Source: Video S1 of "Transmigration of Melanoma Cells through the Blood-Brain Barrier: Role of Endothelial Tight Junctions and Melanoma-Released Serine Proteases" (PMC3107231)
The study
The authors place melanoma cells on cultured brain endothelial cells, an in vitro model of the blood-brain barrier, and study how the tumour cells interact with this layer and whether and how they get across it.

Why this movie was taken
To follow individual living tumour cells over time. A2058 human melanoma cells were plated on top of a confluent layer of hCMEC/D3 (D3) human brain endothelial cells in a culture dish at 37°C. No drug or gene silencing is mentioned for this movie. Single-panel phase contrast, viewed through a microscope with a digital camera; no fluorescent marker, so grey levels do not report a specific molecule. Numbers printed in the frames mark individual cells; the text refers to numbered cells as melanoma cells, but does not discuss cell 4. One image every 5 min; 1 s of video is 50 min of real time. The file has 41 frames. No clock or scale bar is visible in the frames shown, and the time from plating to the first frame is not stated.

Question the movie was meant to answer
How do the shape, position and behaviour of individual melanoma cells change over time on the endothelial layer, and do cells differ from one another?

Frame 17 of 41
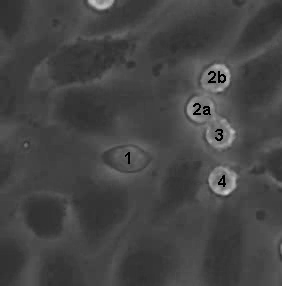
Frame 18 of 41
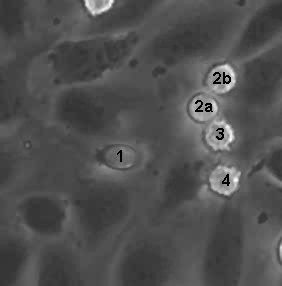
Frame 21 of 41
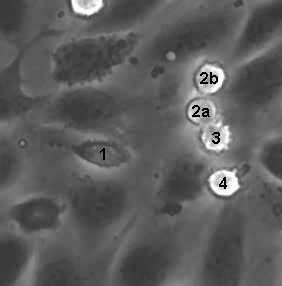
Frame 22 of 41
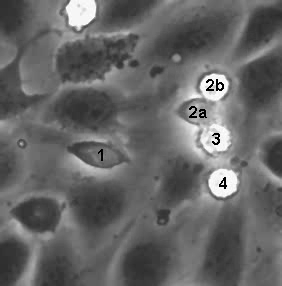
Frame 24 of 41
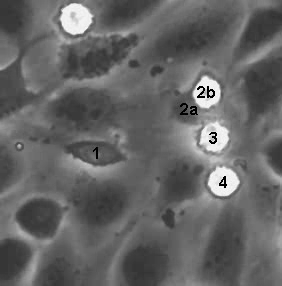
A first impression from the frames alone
The unnumbered round cell flattens into a site that first showed a pale, round-edged area, possibly an existing opening in the layer. Seen: a pale area with a smooth curved rim widens from about frame 17 to 22. The unnumbered round cell comes to lie beside it, the pale area shrinks to a teardrop in frames 29-31, and it vanishes as that cell turns into a dark tapered body by frames 33-35. A second pale rounded patch is visible toward the edge of the field in frames 20-24. Established knowledge: endothelial cells can open rounded transcellular holes, and pale smooth rims can also be lamellae or giant blebs. Inference: the tumour cell may use a hole that formed without it, which would make local endothelial state set the timing of entry.

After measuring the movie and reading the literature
Tumour cell settles beside a closing pale patch
In one event, a rounded thin or bare patch appeared in a brain endothelial layer before a tumour cell's body reached it and was already shrinking on arrival; the cell moved toward it but flattened mostly beside it, so use of a ready-made hole is untested.

What cannot be tested comes first: there is no endothelial label, no height information, no tumour-free movie, and only one event. Cause and mechanism therefore stay open.

The observation itself holds. Beside a dark granular endothelial cell, a pale area with a smooth curved rim appears in frame 17, peaks near 2000 px in frame 22, and is a sliver by frame 32. The tumour cell that later flattened here was 29 px away, edge to edge, in frame 21, so its halo or visible body did not start the patch. The halo lies inside the pale side and dark material outside, which means the patch is optically thinner than its surround. A gap or very thin sheet at a cell margin fits better than a thick bleb. Bare substrate is not shown: the core is close to ordinary thin monolayer and dimmer than the slit behind cell 1.

Whether the cell used the patch is undecided. Against use: the patch shrank by about 35-54% between frames 22 and 27, before visible contact; the flattened outline overlapped it by only 15-22%; and 45% of its frame-28 area was taken by dark material that was not the tumour cell, probably a neighbour (inference). For use, and against my own reading: six of seven steps before contact pointed at the patch; with the dark rim allowed for, the cell was only 5-7 px away while it shrank, so hidden protrusions may have touched it; area rose again in frame 28; and the last closure coincided with contact and flattening at the remaining slit.

The counts are small and by eye. One of six flattening tumour cells examined had a patch beside it first, and one of three rounded patches noticed had a tumour cell flatten beside it. In these two movies a visible patch was neither needed for flattening nor always followed by it. The counts do not exclude a local effect on this one cell.

The paper mentions neither this cell nor the patch in the text read, and none of its nine figures shows them. Its 'preformed routes' are left by earlier melanoma cells. The idea that cancer cells exploit gaps the endothelium opens by itself is in PMC6497229; PMC10605101 links weakened brain junctions to more melanoma intercalation. What is left as new is a single followed example.

Verdict: observation confirmed; pre-existing opening possible; use of it untested. Endothelial membrane label, interference reflection, a tumour-free control and many events would decide.

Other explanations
1. Tumour cell uses a pre-formed opening (first reader). For: patch seen first by 25 min or more; directed approach in 6 of 7 steps; flattening at its last slit. Against: 15-22% overlap, shrinkage before visible contact, 1 of 6 flattening cells and 1 of 3 patches. About 0.2.
2. Thin endothelial lamella or fluid-filled bleb rather than an opening. For: smooth convex rim, even interior, core near monolayer brightness. Against: halo polarity is opposite to that of a thick protrusion. About 0.25 as to what the patch is; a very thin sheet is not excluded.
3. Transcellular hole in one endothelial cell. For: rounded rim, growth and closure. Against: lies between the granular cell and a dark neighbour, with no single-cell rim seen all round. About 0.1.
4. Patch caused by melanoma factors or by other tumour cells. For: tumour cells already present; in the paper melanoma-conditioned medium lowered junction proteins less than direct contact did (text; Fig 7). Against: no test here. About 0.25 as to cause; compatible with 1-3.
5. Optical artefact. Against: seen from f17, with 68-29 px separation, through lamp changes. Below 0.03.
These answer different questions (nature, cause, use) and do not sum to 1.

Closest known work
PMC6497229 (opened), nearest: HUVEC gaps form without tumour cells, mostly at three-cell vertices; cancer cells preferentially extravasate at vertices, and the authors suggest they exploit autonomous gaps. Same: the central idea. Differs: gaps of a few microns, location statistics. Left as new: one brain endothelial event in which a visible, large, rounded patch is followed until a melanoma cell flattens beside it.
PMC10605101 (passages): melanoma cells intercalate only at brain endothelial junctions, more when the barrier is compromised by cytokine or knockout.
PMC4266671 (passages): uveal melanoma cells flatten into the monolayer at junctions; no earlier gap in the passages read.
PMC4183660 (passages): a hole forms below the tumour cell and widens; opposite order.
PMC5490010 and PMC10959525 (abstracts only): toxin-induced endothelial tunnels; no tumour cells mentioned.

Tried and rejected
Single-window drift tracking failed where tumour cells moved through it; the median was used and overlap reported both ways. Brightness alone cannot say bare or thin. Re-seeding moved patch areas by up to about 30%, so 'halved by frame 27' was relaxed to 35-54%. The claim that the cell merely happened to be nearby was softened because its path pointed at the patch; a cell coming from above would also do so, and one track cannot separate the two. Round cells near bright spaces in S2 were not counted as counter-examples because they were not tracked. Searches for spontaneous large endothelial holes met by tumour cells gave no direct match.

